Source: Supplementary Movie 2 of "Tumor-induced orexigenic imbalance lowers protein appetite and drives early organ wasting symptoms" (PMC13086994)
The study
The authors switch on an active form of the Yki oncogene in gut progenitor cells of adult flies and study feeding, brain neuropeptide signalling (NPF, the fly relative of NPY) and organ wasting.

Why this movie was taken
It tests how an NPF neuron responds to factors in the blood of tumor-bearing flies. A dissected male brain is kept in HL3 saline and imaged live by confocal microscope (40x oil lens). NPF neurons express the calcium sensor GCaMP7b (brighter when calcium rises) under NPF-Gal4; a Cherry reporter was used to find them. The view is a single panel with one dorsal median NPF-P1 neuron, shown in false colour, presumably coding GCaMP intensity. Each frame is a maximum projection of 5 planes 2 µm apart, acquired about every 5 s. After more than 10 imaging rounds, hemolymph from male flies with the gut tumor (day 6) is added to the bath. A companion movie uses control hemolymph. No clock or scale bar is visible in the first and last frames.

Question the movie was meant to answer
Does calcium in the NPF-P1 neuron change after tumor-fly hemolymph is added, and if so, how and when?

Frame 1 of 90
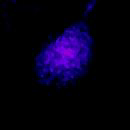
The cell filling the view is the soma of one dorsal median NPF-P1 neuron, a large peptidergic cell in the fly brain. Neurons of this kind package NPF into dense-core vesicles. When they depolarise, voltage-gated channels admit calcium, which can trigger peptide release, mainly from distant terminals; calcium stores or receptor signalling can also raise it. GCaMP7b therefore reports the cell's excitation at the soma, not NPF secretion itself. In a living fly, hemolymph bathes the brain but a glial barrier screens it, so a tumor-derived factor might act on this neuron directly, through glia, or through upstream neurons. Adding tumor-fly hemolymph to the explanted brain tests whether circulating signals can change its activity without the gut attached.

For now the neuron sits in saline, before any hemolymph, and its whole soma gives a clear GCaMP signal in the lower part of the false-colour range, assuming the usual dim-to-bright order. That does not make its calcium low: display gain and the amount of GCaMP7b also set brightness, so the cell could be resting or tonically active, and the signal leaves room for either a rise or a fall. The stronger centre probably reflects the thicker middle of the cell in the projection rather than a local calcium source. A faint segment beyond the tapered end is probably its primary neurite. One frame cannot show whether the cell is steady; the coming rounds set that baseline.

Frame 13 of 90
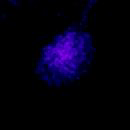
The NPF-P1 neuron holds a steady resting calcium for about a minute, then begins to lose it abruptly in the last round. Through the first twelve rounds its overall GCaMP7b signal stays within about 5% of its mean, while brighter specks change place without spreading, which is noise rather than local calcium release. Between the twelfth and thirteenth rounds, about 5 s apart, the signal falls by about a fifth, several times the earlier round-to-round variation. The soma keeps its position and the drop affects centre and margins together, so sideways movement does not explain it, and bleaching would not wait a minute and then act in one round.

Hemolymph is due after more than 10 rounds, so it has probably just reached the brain. If calcium is falling, the cell may be losing tonic excitation or gaining inhibition, which closes voltage-gated calcium channels; that would mean it was active at rest. Adding fluid could also dim the image by shifting focus or altering light or pH, and the Cherry signal that could help separate these is not shown. One round cannot tell a lasting step from a brief disturbance.

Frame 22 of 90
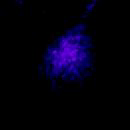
The NPF-P1 neuron completes an abrupt fall and settles at a lower level, the clearest change so far. GCaMP7b drops to about two thirds of its starting strength within two or three rounds (10 to 15 s), then stays there for half a minute with only round-to-round flicker. The loss runs through the centre, flanks and neurite, as expected if calcium falls across the whole soma; the margins look hardest hit partly because faint signal is cut off at black.

A fall this quick fits reduced calcium entry, for instance if a transmitter or hormone in the hemolymph hyperpolarises the cell or silences a tonic excitatory input. GCaMP also needs time to dim, so the electrical change could be faster. It is not specific to tumor blood: in the companion movies, neurons given either of two control hemolymphs also dim by about 20 to 40% over the same rounds. Anything common to adding hemolymph, such as ordinary blood solutes, changed ions or pH, or a focus disturbance, could therefore cause this first step. The matched timing also supports addition at about the one-minute mark. Whether the cell recovers or stays suppressed is the more telling question.

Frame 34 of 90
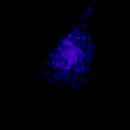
The NPF-P1 neuron does not recover; after holding its reduced level for a few more rounds, it drifts lower, from about 65% of its starting GCaMP7b signal to about 50% by the end. The decline is gradual, unlike the earlier step, so a second, slower process may be under way. A lasting inhibitory input or slower receptor signalling could keep lowering calcium entry, while clearance pumps remove what is already inside. Brief bright patches in the upper soma vanish by the next view, so they look like noise rather than calcium release that recruits the rest of the cell.

This slow fade is uneven: one flank of the soma loses most of its signal while the opposite flank barely changes, and the bright region shifts slightly toward the surviving side. A calcium fall in a compact soma should be fairly uniform, so the cell is probably also shifting or tilting out of the imaged planes, and bleaching may add to the loss. The total signal falls even when a sideways shift is allowed for, so such a shift alone is not enough.

At nearly three minutes, the control-hemolymph neuron has almost returned to baseline in its companion movie, but this one has not.

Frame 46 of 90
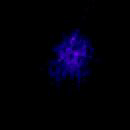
The NPF-P1 neuron reaches its lowest signal so far, near 40% of its starting GCaMP7b level, and the slow decline begins to level off. The soma dims from about half its starting signal at the start of this interval to about 40% by some 3 min 20 s, then stays close to that level. Brighter spots change place from round to round without building or spreading, so no excitation interrupts the fall.

The neurite, traceable before, disappears during this fade, as does one flank of the soma. Low calcium throughout the cell would make thin, faint parts drop out of the display first, so this is not evidence that the neurite was inhibited more strongly. Slow movement of the cell continues and probably exaggerates the loss on that flank; allowing for a shift and for the black cutoff leaves a real dimming of roughly a third from baseline.

Reduced calcium therefore remains a good explanation, with inhibition or lost tonic excitation as possible causes. Bleaching and movement out of focus could contribute, and without Cherry their shares are unknown. The neuron given control hemolymph is already slightly above its own baseline by this time, so the difference now lies in the absence of recovery.

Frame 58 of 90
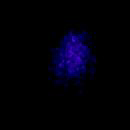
The NPF-P1 neuron stays suppressed for another minute, at the floor of its GCaMP7b signal. The soma remains near 40% of its starting displayed level, with round-to-round flicker but no further steady fall and no recovery. Small bright patches rearrange within the centre without persisting or spreading, and the neurite cannot be followed.

The plateau fits a new balance, in which a lower calcium influx is matched by the pumps that extrude or store calcium, though a fading bleach or an end to the cell's slow movement could also flatten the curve. The soma's position is now nearly stable, so movement is no longer an obvious source of change.

If this is a response to hemolymph, it has lasted more than three and a half minutes, longer than a single synaptic inhibition would last. It would need a continuing signal, such as a circulating factor that remains in the bath, a peptide or G-protein receptor holding potassium channels open, or a silenced excitatory input. The movie does not report which, and no strong depolarisation or lasting release of stored calcium breaks the low state.

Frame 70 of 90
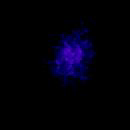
The NPF-P1 neuron remains in its low-calcium state as imaging nears six minutes, though its signal may be starting to edge up in the last few rounds. For most of the interval GCaMP7b across the soma stays near 40% of its starting level; the final round is a few percent higher, still within reach of the flicker.

About halfway through, one streak of the central soma brightened for a single round by about two thirds over the round before, then fell back within 5 to 10 s. The rest of the cell did not follow and the whole-soma signal hardly changed. A small spontaneous calcium transient could look like this, yet a real somatic rise should usually spread through the cytoplasm, so noise and video compression remain the likelier cause.

The margins stay faint and the neurite stays out of sight. The long plateau argues against inhibition that keeps deepening. It does not show that the cell is still receiving an inhibitory signal, because removal of tonic excitation would leave it just as quiet. Signalling that leaves calcium unchanged, or events in distant terminals, cannot be seen here.

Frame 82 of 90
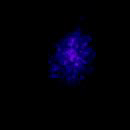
The NPF-P1 neuron is still strongly suppressed relative to its baseline, but its calcium may have begun a weak recovery. The soma holds at about 42 to 47% of its starting GCaMP7b signal, a little above the floor of the preceding minutes, with the gain mainly in the centre. The margins and neurite remain faint. One central spot brightens for a single round late in the interval and vanishes in the next, so it looks like another flicker rather than a transient that recruits the cell.

A small recovery could mean that inhibition is weakening, for example as receptors desensitise or the hemolymph disperses in the bath, or that the cell is regaining some tonic drive. Bleaching alone would not raise the signal, although slight movement back into focus could. The change is too small and slow to count as activation.

In the control companion, the neuron recovered from its first dip within about a minute and a half and has since remained brighter than it began. The lasting low state here therefore fits suppression by something in tumor-fly hemolymph, but one neuron per condition cannot exclude differences between brains or in focus.

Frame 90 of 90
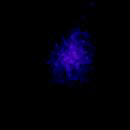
The NPF-P1 neuron ends the recording, after about seven and a half minutes, with its calcium signal still about half its starting displayed level. GCaMP7b lies at about 46 to 50% of baseline in these last rounds, roughly a fifth above the floor but with no clear gain over the interval's first round. The central soma carries most of it; the margins stay faint and the neurite leaves only rare specks. This is a slight, incomplete recovery, not excitation.

The movie therefore shows a fall and a failure to recover after tumor-fly hemolymph was due, rather than a flat trace. In the companion movies, both control neurons dip at first but finish about 20 to 40% brighter than they began, so the lasting loss is the part that could be specific to tumor blood. Tumor factors might inhibit the neuron, remove an excitatory input, or block the rise that ordinary hemolymph allows; the frames cannot choose among these or between direct and indirect action. Movement and the black cutoff exaggerate the size of the loss, so several brains and a Cherry-corrected trace are needed. If the suppression is real, less NPF may be released, which would be expected to weaken feeding drive: in other work, blocking vesicle release from NPF neurons reduces feeding (PMC5369665). Neither release nor feeding is measured here.

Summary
NPF-P1 neurons are large peptidergic brain cells that, when excited, admit calcium, which can trigger neuropeptide release. GCaMP7b tests whether tumor-fly hemolymph changes this soma's activity, directly or through glia or upstream neurons. For about a minute the neuron holds a steady signal, within about 5%. At frame 13 its signal drops abruptly, reaching about two thirds of baseline within 10 to 15 s, and holds there to about 2 min. It then fades slowly to about 40% by 3 min 20 s (frame 41), while the neurite and one flank disappear. It stays near that floor until almost 6 min, then rises slightly to just under 50% at the end (frame 90). These are displayed levels: slow movement of the cell and a cutoff of faint signal at black exaggerate the loss, which is nearer a third at the floor when both are allowed for. No sustained rise above baseline occurs.

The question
Calcium appears to fall, not rise. The fall starts when hemolymph was due, and its sharp onset after a flat baseline argues against bleaching. The first dip is not tumor-specific: neurons given either of two control hemolymphs dim by about 20 to 40% over the same rounds. They then recover and finish about 20 to 40% above baseline, whereas this neuron stays low for more than six minutes. The lasting suppression is therefore the best candidate for an effect of tumor factors. This is one neuron per condition, the addition is unmarked and Cherry is not shown, so focus changes are not excluded and the route cannot be assigned.

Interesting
First, the response may have two parts, a fast dip common to hemolymph and a lasting failure to recover. Ordinary blood solutes or the disturbance of adding fluid might cause the dip, and tumor factors might prevent the rebound. Confidence is moderate that the traces differ, low about the cause. Test with saline and heat-treated hemolymph, Cherry-corrected traces and voltage recording in several brains.

Second, the Yki gut tumor is known to secrete wasting factors including the insulin-binding protein ImpL2 and the cytokine Upd3 (PMC11741341). In the companion movies, the neuron given Upd3 hemolymph dips and then rises above baseline, the one given ImpL2 hemolymph falls slowly and mostly recovers, and the one given both declines to under 60% without recovery. The two factors might act together to hold the cell low, perhaps by reducing insulin signalling while a cytokine acts through another route. Confidence is low with single cells. Test by removing each factor from tumor-fly hemolymph and by knocking down their receptors in NPF neurons or glia.

Third, the slow fade is uneven across the soma, which a calcium change alone should not produce. Movement or tilt probably adds to it, and the vanished neurite may simply have fallen below the display's cutoff. I am fairly sure of this caution. Test with deeper stacks and a Cherry outline, then high potassium at the end to check that the cell can still respond.

